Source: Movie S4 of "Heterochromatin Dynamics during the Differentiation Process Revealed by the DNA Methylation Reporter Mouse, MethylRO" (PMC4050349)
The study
The authors made a knock-in mouse (MethylRO) that expresses a red fluorescent probe for methylated DNA, mCherry-MBD-NLS, from the ROSA26 locus. They use it to follow methylated DNA and heterochromatin in living embryos, embryonic stem cells and tissues.

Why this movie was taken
To relate the probe's nuclear pattern to the cell cycle in preimplantation embryos. A living MethylRO mouse embryo is filmed from the two-cell to the eight-cell stage. mCherry-MBD-NLS (red in merges) binds methylated DNA; its major foci mark pericentromeric heterochromatin. EGFP-PCNA (green in merges) is the proliferating cell nuclear antigen probe, used to judge cell-cycle phase. Panels: top left, transmitted-light image merged with both colours, with clock (h:min); top right, MBD alone in grey; bottom left, PCNA alone in grey; bottom right, two-colour merge. The clock runs from 00:00 to 20:35, which over 248 frames is about 5 min per frame. No scale bar is visible.

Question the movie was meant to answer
How does the distribution of the methylated-DNA probe in the nuclei relate to the cell cycle, as judged from PCNA, in early embryos?

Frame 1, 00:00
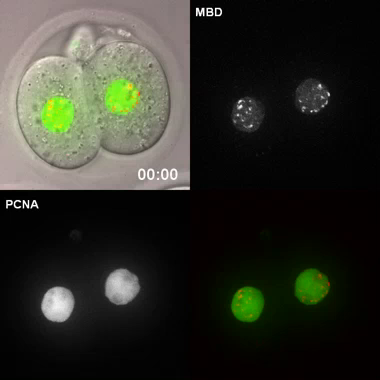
This is a living two-cell mouse embryo, two blastomeres inside the zona pellucida with a polar body in the cleft between them. At this stage the embryo divides without growing, and its genome is shedding much of the methylation it inherited, yet pericentromeric satellite repeats keep enough methylated CpG for the MBD probe to bind. PCNA is the sliding clamp that holds DNA polymerase on its template. Free clamp spreads through the nucleoplasm in G1 and G2, gathers into replication foci during S phase, and disperses into the cytoplasm when the nuclear envelope breaks down. Filming both probes therefore asks whether heterochromatin is rearranged as the cycle advances.

Both blastomeres are now in interphase with intact envelopes, since PCNA is confined to two rounded nuclei. It is nearly smooth there, with shallow dimmer patches that are probably nucleolar precursor bodies or compact chromatin, so neither cell shows an obvious S-phase pattern. G2, which is long at the two-cell stage in mouse, is the likelier reading, but G1 looks similar and only the time to division will decide. Methylated heterochromatin forms many small, separate MBD foci over a weak nucleoplasmic background, several of them lining the nuclear edge, and unevenly spread in both sisters.

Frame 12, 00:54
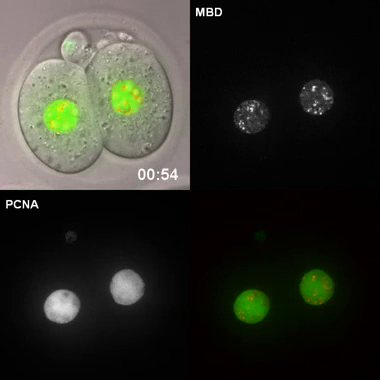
Both blastomeres stay in interphase for these 54 minutes. PCNA remains inside the two nuclei and never gathers into replication foci, so neither sister enters an obvious S phase. This fits the G2 reading but does not yet exclude G1.

Methylated heterochromatin keeps its form as many small, separate foci, but the foci do not hold fixed positions. In the nucleus farther from the polar body's side of the cleft, and likewise in its sister, the MBD foci change arrangement from one time point to the next, and the PCNA-poor patches shift too. Since both move without foci visibly fusing or dissolving, the nuclei are probably turning within the cytoplasm, driven by cytoskeletal forces, with some local chromatin motion added. Changing focal depth could contribute, so this is not evidence of heterochromatin remodelling.

The polar body becomes rounder, and its nucleus retains faint, mottled PCNA. That shows it keeps some nuclear clamp, but not that it is replicating.

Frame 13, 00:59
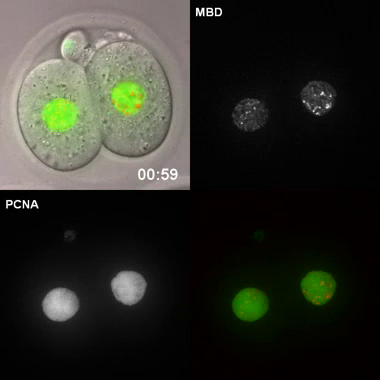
Both blastomeres still confine PCNA to their nuclei, with no replication foci and no leak into the cytoplasm, so neither has broken down its envelope. The one touching the polar body is, however, probably entering prophase.

In that cell, within five minutes, methylated heterochromatin gives way from bright MBD foci to fine, weak points. The foci lose about half their brightness above the nucleoplasm, while the nucleoplasmic MBD falls by only about a tenth. The PCNA-poor patches fade too, and the clamp looks nearly uniform. The nucleus keeps its size and sharp edge, so it has not left focus as a whole, although turning inside the cell could still hide some foci. Probe release from heterochromatin that is starting to condense, together with dissolving nucleolar precursor bodies, would explain both losses. Real demethylation would be unlikely to act so fast.

The other nucleus keeps foci as bright as five minutes earlier, many near its edge, in a new arrangement. Its outline is no less round than before, so it gives no sign of prophase yet.

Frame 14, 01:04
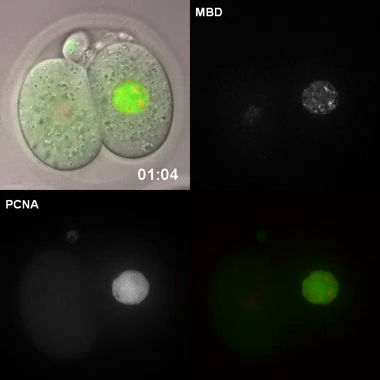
The blastomere touching the polar body has entered mitosis. Its nuclear envelope has lost its barrier within about five minutes, so PCNA, which is not held on DNA outside replication, has spread thinly through the whole cell. The faint, even glow reaching the cell's edge points to dilution into a much larger volume rather than destruction of the clamp. Methylated DNA stays behind as a dim, blurred MBD cluster, narrower than the former nucleus, where chromosomes are probably condensing and being gathered by the spindle. MBD haze in the cytoplasm rises at the same time, so much of the probe was unbound or has been released, though chromosomes out of focus would also look dim.

Division without a preceding S-phase pattern supports G2 for this cell, and breakdown so soon after its foci dimmed supports prophase as the cause.

Its sister still encloses PCNA, but its MBD foci now lose about two-fifths of their brightness above the nucleoplasm, the same change this cell showed five minutes before breakdown. The sister is therefore probably in prophase, slightly behind.

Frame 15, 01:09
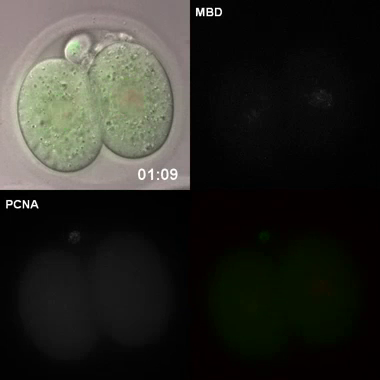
The second blastomere has now followed its sister into mitosis. Its envelope stopped confining PCNA within the last five minutes, and the clamp that filled a bright nucleus is spread thinly to the cell edge. The polar body nucleus keeps its mottled PCNA, so this is envelope breakdown rather than a general loss of signal. The sisters are therefore roughly five minutes apart, and entry without a visible S-phase pattern supports G2 for both.

In the newly mitotic cell, methylated heterochromatin persists as a weak, grainy MBD patch, slightly smaller than the former nucleus. The cytoplasmic MBD haze rises as it did in the sister, so unbound probe has escaped while some stays on condensing chromosomes. In the earlier cell only a few faint points remain, perhaps chromosomes gathering on the spindle or lying partly out of focus. Neither cell shows separated chromosomes or a furrow.

This nucleus's foci dimmed at its last time point before breakdown, just as its sister's did. Release of the probe from heterochromatin therefore seems to begin in prophase, before the envelope opens.

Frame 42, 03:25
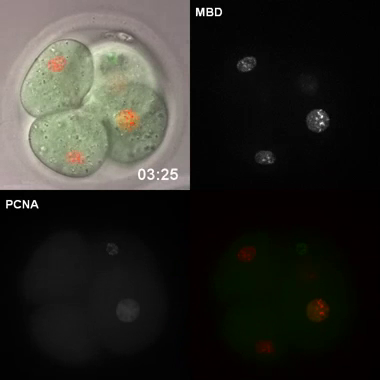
Both blastomeres have completed mitosis, making a four-cell embryo. The MBD signal nearly vanished after envelope breakdown, then returned faintly on a narrow chromosome plate in the polar-body-side blastomere and a rounded patch in its sister, probably a plate seen face-on. The later-entering blastomere exited first. Its chromosome patch brightened from about 02:35 and split by 02:49, while the other cell separated its sets between 02:55 and 03:00. Chromosomes thus took over 1.5 hours to attach and align, then parted within minutes, and entry order did not fix exit order. In each cell MBD climbs steeply as anaphase begins and is strongest on the compact separated sets.

MBD rebinds before nuclei recover PCNA. Both daughters of the polar-body-side cell hold compact, MBD-rich chromatin but no concentrated clamp. One daughter of the other cell has a larger, round nucleus with smooth PCNA and bright foci, suggesting restored import and early G1 decondensation; its sister is out of focus. Mitotic dimming probably reflects reduced probe binding, partly focus, rather than DNA demethylation.

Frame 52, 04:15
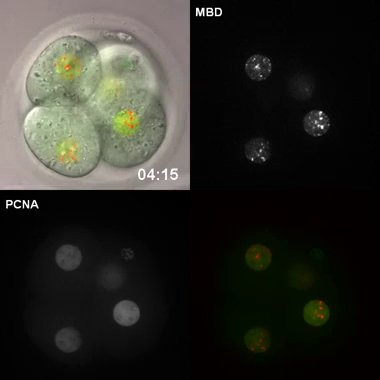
All four blastomeres are rebuilding interphase nuclei, and the two daughters that lagged have nearly caught up. Their compact oval chromatin swells into round nuclei about as wide as the leading one. PCNA is barely detectable in them at 03:35, distinct by 03:50, and still rising at 04:15. The cytoplasmic haze thins meanwhile, so resealed envelopes are probably importing existing clamp rather than relying on new synthesis. The out-of-focus fourth nucleus also gains PCNA, and the leading one keeps brightening.

As chromatin decondenses, the dense MBD mottling opens into discrete foci over a weaker background. Pericentromeric heterochromatin probably stays compact while the other chromatin spreads. Foci crowd one side of the leading and lower nuclei, perhaps a remnant of anaphase, when centromeres lead toward the poles, though nuclear rotation could produce other views.

PCNA remains nearly smooth, without replication foci, consistent with G1. MBD foci therefore reappear before visible S phase and do not require replication.

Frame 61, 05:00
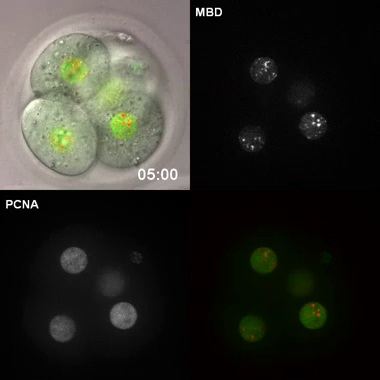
The three in-focus blastomeres are in G1 or perhaps just entering S phase, but none shows a recognisable replication pattern. PCNA, nearly smooth at 04:15, takes on a fine grain by about 04:45 in the upper nucleus and the lower-right one, and hardly changes in texture in the lower-left one. Clamps loading at many small replication sites would give such grain about two hours after anaphase. The change is slight, however, and rising signal also makes nucleoplasmic texture easier to see, so S-phase onset is only a possibility.

The lagging nuclei still gain PCNA while the cytoplasmic haze thins, so import continues and narrows the gap with the leading nucleus.

Methylated heterochromatin stays in discrete MBD foci, with no matching large PCNA foci, so pericentromeric repeats are not visibly being copied. The foci regroup within each nucleus, probably through nuclear rotation and chromatin movement. The lower-left nucleus also moves toward its cell's centre, perhaps drawn by microtubules.

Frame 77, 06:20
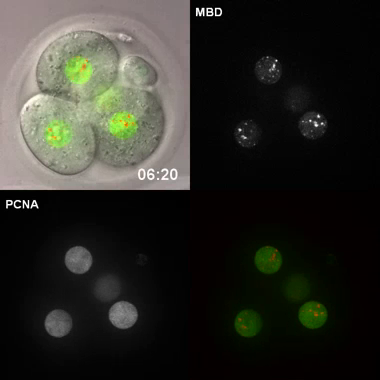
The three in-focus blastomeres remain in interphase with sealed nuclei, and their cycle phase does not visibly advance over these 80 minutes. PCNA forms neither distinct replication foci nor rings around the MBD foci. The fine grain that had appeared in the lower-right nucleus subsides somewhat, the upper one keeps it, and the lower-left one gains a little. Without a progressing pattern, G1 and early S phase cannot be told apart here. The nuclei enlarge slightly, and the lower-left one narrows its PCNA lag, probably through continued import.

Methylated heterochromatin stays as separate bright foci that change position: in the lower-left nucleus they go from its lower edge to one side, and in the upper nucleus the cluster drifts sideways. Whole groups moving together suggests nuclear rotation, probably cytoskeletal, rather than heterochromatin being rebuilt.

The polar body settles into focus between its neighbours as its mottled PCNA nearly disappears. It may be losing nuclear clamp, or its nucleus may have left the focal plane.

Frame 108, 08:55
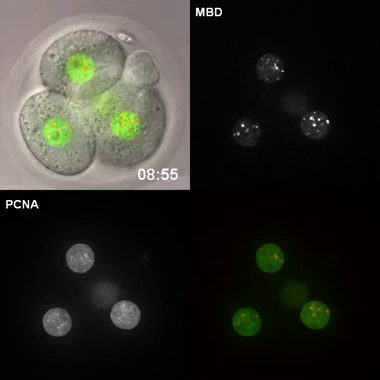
The three in-focus blastomeres are now recognisably in S phase. PCNA, only finely grained at 06:20, becomes patchy from about 07:40, and by 08:55 all three nuclei carry small bright foci over a diffuse pool, as expected when clamps load at clustered replication sites. The clear pattern comes about five to six hours after anaphase. Replication may have begun earlier, at sites too fine to resolve.

Methylated heterochromatin keeps discrete MBD foci, so replication so far does not visibly disperse it. In the upper nucleus the brightest PCNA patch lies at or beside the MBD cluster, and the two signals come to coincide more closely between 08:10 and 08:55. Some pericentromeric repeats there are probably starting to replicate, and its foci are slightly weaker. The brightest foci in the other two nuclei keep their brightness and mostly lack matching clamp.

In the lower-left nucleus, several small round bodies, probably nucleolar precursors, give way to fewer, larger ones with MBD foci at their rims. They may be fusing, though nuclear rotation could also change which ones are in focus. Pericentromeric repeats commonly gather around these bodies in early mouse embryos.

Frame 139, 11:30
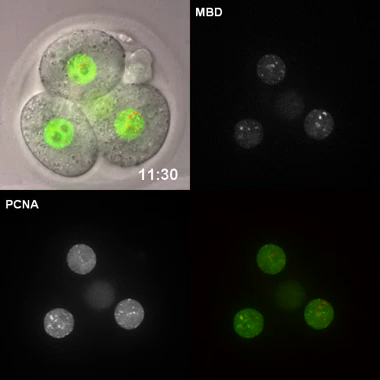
The three in-focus blastomeres have moved into mid-to-late S phase and are replicating their pericentromeric heterochromatin, slightly out of step. PCNA's small foci give way to fewer, larger ones, first in the upper nucleus (about 09:20 to 10:10), then the lower-right (09:45 to 10:40), and last in the lower-left, which still carries coarse foci at 11:30 while the other two are returning to finer spots. Several large clamp foci coincide with MBD foci, most clearly in the lower-right nucleus around 10:10, as expected if methylated satellite repeats are being copied.

MBD foci dim in the same order: mainly 09:00 to 09:55 in the upper nucleus, 09:15 to 10:45 in the lower-right and 10:15 to 11:15 in the lower-left. Each nucleus's brightest foci lose nearly 60% of their excess over the nucleoplasm, while the nucleoplasmic MBD barely changes. That argues against bleaching, and the matched timing makes rotation unlikely as the sole cause. New hemimethylated DNA would bind the probe poorly, since human MBD1's domain binds hemimethylated CpG with markedly reduced affinity (PMC7055227). Loosening of replicating chromatin could contribute. A few foci still stand out in the lower-right nucleus at 11:30.

The polar body's outline turns angular, perhaps a sign of decline.

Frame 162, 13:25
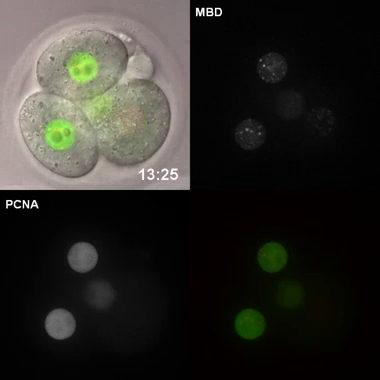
The three in-focus blastomeres finish DNA replication, and the lower-right one goes on into mitosis. Its PCNA foci fade to a smooth pool by about 12:00, the lower-left nucleus follows by 12:30 to 12:40, and the upper one keeps a few small late foci until about 12:45. The upper cell reached coarse foci first yet finishes last, so timing within S phase differs between blastomeres.

After S phase, the lower-right nucleus regains bright MBD foci during roughly an hour of G2, to about 60% of their earlier brightness above the nucleoplasm. The other two hardly brighten, although some of their foci lie around nucleolar precursor bodies. Recovery is therefore partial. Maintenance methylation may lag or be incomplete, as UHRF1, which recruits the maintenance enzyme, is mostly cytoplasmic in preimplantation embryos (PMC5643148); bleaching over hours could add to it.

From 13:15 the lower-right foci dim to fine points, and its nucleolar body fades, as in the first prophase. Its envelope breaks down between 13:20 and 13:25. PCNA dilutes through the cell, while MBD persists as faint scattered patches, probably on condensing chromosomes. The neighbours retain nuclear PCNA, so this is cell-specific.

The polar body rounds up again, weakening my suggestion of decline.

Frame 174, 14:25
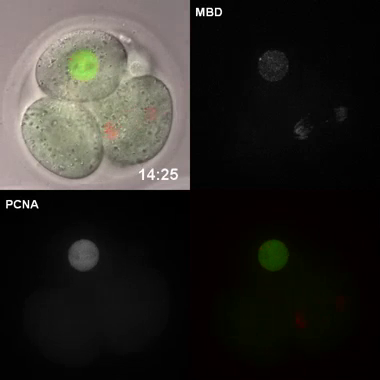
The lower-right blastomere has reached anaphase, while its lower-left neighbour is still in mitosis. In the lower-right cell, faint MBD points gather into a narrow plate by 13:45, which brightens by 14:05. Between 14:15 and 14:25 it splits into two well-separated, brighter sets, with no furrow yet. Envelope breakdown to anaphase took about 55 to 65 minutes, shorter than in the first division. MBD recovery again accompanies chromosome separation, probably because binding is restored at mitotic exit. A few MBD specks between the sets may be lagging chromatin.

The out-of-focus fourth nucleus loses its clamp between 13:30 and 13:40, probably through envelope breakdown. The lower-left cell follows between 13:40 and 13:45, diluting PCNA and leaving MBD almost undetectable. Its MBD foci dimmed to fine points over the ten minutes before.

The upper cell still encloses its PCNA, but from 14:15 its MBD foci become finer, and by 14:25 its nucleolar precursor bodies fade. Every nucleus followed closely so far has dimmed its foci just before its envelope opened, so the upper cell is probably in prophase.

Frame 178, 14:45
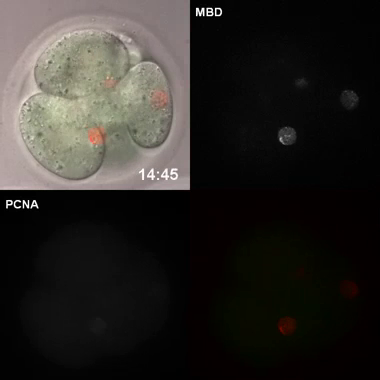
The lower-right blastomere completes division, and its daughters begin rebuilding nuclei while the upper cell enters mitosis. A cleft separates the daughters by 14:30, and one slides partly beneath the lower-left cell. Their chromosome sets are then compact and strongly MBD-positive. Thin MBD strands trail from both sets toward each other at 14:30, probably late-segregating chromatin; they shorten by 14:35 and are gone by 14:45, perhaps drawn in. By 14:45 both sets have rounded and widened into small nuclei with grainy MBD. Faint PCNA collects first in the daughter beside the lower-left cell, suggesting its envelope has resealed and import has started. MBD binding again precedes clamp import.

The upper envelope breaks down between 14:25 and 14:30, spreading PCNA through the cell and leaving MBD barely detectable. This supports the prophase reading of its fading nucleolar bodies and finer foci.

The lower-left cell remains in mitosis after about an hour. A faint MBD cluster appearing near the upper cell's lower edge by 14:45 probably belongs to the out-of-focus fourth blastomere, perhaps in anaphase, since the upper cell entered mitosis too recently.

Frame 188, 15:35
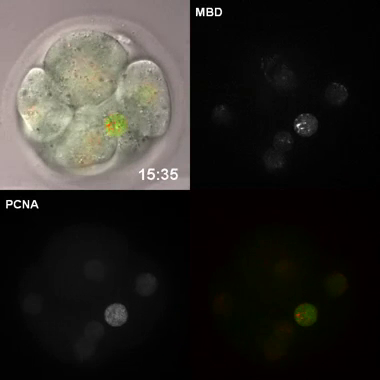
The embryo passes from five or six cells to probably seven, as the lower-left blastomere divides and the upper one begins to separate its chromosomes. In the lower-left cell, MBD is a broad faint patch at 15:00; by 15:10 two compact, MBD-positive chromosome sets lie on either side of a new cleft, so anaphase came about 75 to 85 minutes after envelope breakdown. Both sets then swell and dim, and PCNA is faintly nuclear by 15:35, so early clamp import again follows MBD binding.

The blurred cluster under the upper cell has also become a round, PCNA-containing nucleus, and another appears low in the embryo. These are probably the fourth blastomere's daughters. In the upper cell a faint MBD band is visible from about 14:50 and forms a narrow plate by 15:25; at 15:35 it bows and spreads, probably early anaphase.

The lower-right cell's central daughter shows more clamp than its sister, through faster import or because the sister lies out of focus. Their MBD foci crowd the sides facing away from each other, supporting a remnant of anaphase. The central nucleus's PCNA grain does not yet establish S phase.

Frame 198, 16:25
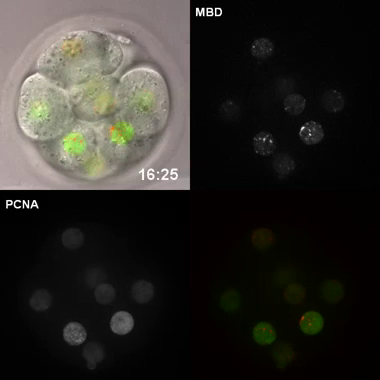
The upper blastomere completes its division, so the embryo now reaches the eight-cell stage, with eight nuclei distinguishable, some blurred. Its chromosome sets are apart by 15:40, and by 15:45 they are compact and strongly MBD-positive, one near the embryo's outer edge and one deep among the other cells, as a new cleft forms. Anaphase thus came roughly 65 to 75 minutes after envelope breakdown, close to its neighbours' timing. Both sets swell into round, mottled nuclei by 16:00, while PCNA is clearly enriched only from about 16:10, so MBD binding again precedes clamp import. Discrete foci emerge as the chromatin opens.

The lower-left nucleus gains PCNA quickly and becomes grainy, perhaps through import plus a move into focus. The central lower-right nucleus instead looks smoother than at 15:35, arguing against established S phase; its MBD foci outline a probable nucleolar precursor body.

A tiny PCNA-positive body, visible beside the lowest nucleus from about 15:40, may be a micronucleus or a nuclear bleb. It carries MBD signal too, as either would.

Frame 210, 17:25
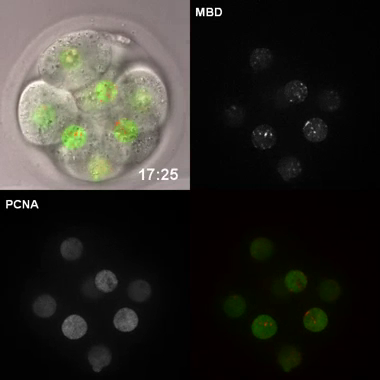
The newest sister nuclei, from the upper blastomere's division, are catching up with the rest of the eight-cell embryo. They contained much MBD but little clamp at 16:25; by 17:25 PCNA has risen strongly in the inner one and more modestly in the outer one, probably through continued import, with refocusing contributing. Both also leave their far ends and move toward each other, as expected if microtubules draw each nucleus back toward the centre of its cell after anaphase. The outer cell rounds up.

No nucleus forms distinct PCNA replication foci. The lower-left one loses some of its grain, so that texture probably did not mark S phase. PCNA-poor patches in the inner nucleus are probably nucleolar precursor bodies. Methylated heterochromatin keeps its discrete MBD foci, with a persistent bright group at one edge of the lower-right nucleus, so this arrangement lasts about three hours after anaphase.

The tiny PCNA-positive body stays beside the lowest nucleus as it shifts, which favours an attached bleb, though a neighbouring micronucleus remains possible.

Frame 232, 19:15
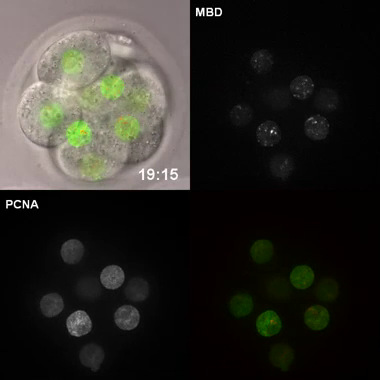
The eight-cell embryo is beginning its next round of DNA replication, led by the lower-left nucleus. PCNA there is finely grained at 17:25, uneven by 18:20, and concentrated in bright patches by 19:15, as expected when clamps load at clustered replication sites. This is about four hours after that cell's anaphase, sooner than the clear pattern came in the four-cell stage. The lower-right nucleus becomes mottled from about 18:40, although its cell divided earlier, so division order again does not set S-phase order. The inner upper nucleus enlarges slightly and gains fine grain, perhaps early S phase. The outer nuclei are too blurred to stage.

Methylated heterochromatin keeps discrete MBD foci, and the brightest ones have no clear matching clamp patches, so replication is probably still mainly euchromatic. The lower-right nucleus's edge cluster persists but weakens.

The left nucleus moves inward within its cell, and some cell boundaries look less distinct, possibly early compaction, though focus could contribute. The small PCNA-positive body stays beside the lowest nucleus, fainter.

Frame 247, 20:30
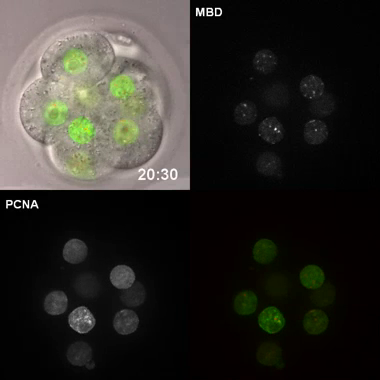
The lower-left nucleus advances through S phase well ahead of the other nuclei in focus. Its PCNA patches coarsen into fewer, brighter foci, clearest from about 20:05, as replication probably shifts toward clustered, later-replicating domains. Clamp and MBD signals also come to coincide more than at 19:15, so pericentromeric copying may be starting. The brightest MBD foci dip slightly but show no sustained loss like that in the four-cell stage.

The lower-right nucleus keeps a mottled PCNA pattern, strongest until about 19:55, while the whole nucleus dims. Its MBD foci become fewer and weaker as well. Early S phase remains possible, but PCNA falls throughout this nucleus, so drift out of focus could account for much of the dimming. It now shows a central PCNA-poor body, probably a nucleolar precursor, with MBD signal nearby. The left nucleus shows similar bodies and clearer MBD foci, probably partly through a focus change.

The small PCNA-positive body stands more distinctly apart as the lowest nucleus shifts, and it still carries faint MBD signal. A micronucleus holding methylated chromatin becomes more likely, though a stalked bleb remains possible. The upper cell still bulges, so full compaction has not occurred.

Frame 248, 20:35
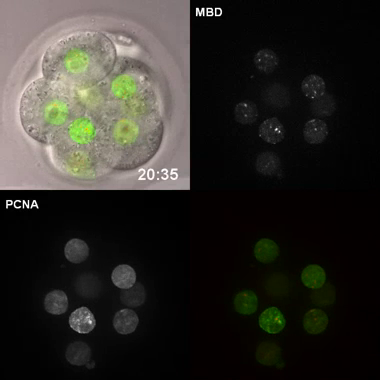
The eight-cell embryo does not visibly change phase in these last five minutes. All distinguishable nuclei still confine PCNA, and only the lower-left one has a clear S-phase pattern. Its bright clamp patches rearrange slightly, and one now lies at or beside the brightest MBD foci. Copying of some pericentromeric repeats may therefore be starting, but nuclear rotation could also bring the two signals together, and the MBD foci have not dimmed. The film ends before this cell could show whether the four-cell-stage dimming recurs. The small shift of the upper cell and its nucleus together suggests movement of the whole blastomere.

Across the movie, methylated heterochromatin keeps discrete MBD foci through most of interphase. The foci dim as pericentromeric repeats replicate in the four-cell nuclei, recover only partly in G2, and dim again in prophase before becoming faint at envelope breakdown. The probe then returns strongly to separating chromosomes before nuclei recover PCNA. Probe binding and chromatin packing thus seem to vary with the cycle; these frames alone cannot show that DNA methylation itself does.

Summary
These blastomeres divide without growing, and their heterochromatin is reorganized within each cycle. At 00:00 both cells of the two-cell embryo were probably in G2, with smooth nuclear PCNA and many MBD foci. The foci dimmed within the five minutes before each envelope broke down (by 01:04 and 01:09), which spread PCNA through the cytoplasm and left MBD faint. Chromosomes separated by 02:49 in one cell and by 03:00 in the other. MBD brightened on the separated chromosomes, and nuclei then swelled and imported PCNA (03:25 to 04:15).

In the three in-focus nuclei of the four-cell embryo, S phase was clear by 08:55 and may have begun earlier. Fewer, larger clamp foci followed (09:20 to 11:30), some on MBD foci, while those foci lost nearly 60% of their brightness above the nucleoplasm. PCNA became smooth by 12:00 to 12:45, but MBD foci recovered only partly. Envelopes broke down slightly out of step (13:20 to 14:30), and eight nuclei were distinguishable by 16:25. By 19:15 one nucleus led the next S phase; at 20:35 it alone had an unmistakable replication pattern.

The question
The movie answers partly. The clearest relation is with mitosis: interphase nuclei hold discrete MBD foci (00:00), the foci dim in prophase (00:59 to 01:04; 13:15 to 14:25), the probe becomes faint after envelope breakdown, and it returns strongly on separating chromosomes, before PCNA re-enters nuclei (03:25; 14:25 to 14:45). Within interphase, foci persist through G1 and early S phase, then dim as clamp comes to overlap them, in the same order as coarse replication foci appear (upper, lower-right, lower-left nucleus; 09:00 to 11:15). Nucleoplasmic MBD barely changes meanwhile, so bleaching is not the main cause. By G2 one nucleus regains about 60% of its earlier foci brightness and the other two hardly any. The relation rests on three nuclei over one cycle here. A second embryo from the same study, filmed with a CENP-C probe, shows comparable dimming midway through the four-cell stage and again before division, though without PCNA to time it. G1, early S phase and G2 are separated mainly by context. The probe's pattern does not show that methylation itself changes.

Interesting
First, MBD fades in mitosis, starting in prophase, and rebrightens at anaphase in successive divisions. Cytoplasmic MBD rises at envelope breakdown, so the probe is released rather than only out of focus. Mitotic phosphorylation may keep it off chromatin until exit. I am confident of the pattern, unsure of the cause. Photobleaching recovery and a binding-dead MBD would test binding; 5-methylcytosine staining would test DNA methylation.

Second, MBD foci dim as they replicate and recover poorly by G2. Hemimethylated CpG binds human MBD1's domain weakly (PMC7055227), and UHRF1 is mostly cytoplasmic in preimplantation embryos (PMC5643148), so satellite DNA may stay partly hemimethylated; looser chromatin is the alternative. Confidence is fairly high in the dimming, low in the cause. Single foci could be tracked in 3D with a methylation-independent satellite label, with and without DNMT1 or UHRF1 depletion.

Third, a tiny body carrying PCNA and MBD sits beside the lowest nucleus from about 15:40 to 20:35, standing more apart near the end. It may be a micronucleus from a missegregated chromosome, or a bleb. Confidence is moderate to low. Lamin, DNA and centromere staining, with histone imaging through the preceding division, would decide, and longer filming would show whether it replicates.

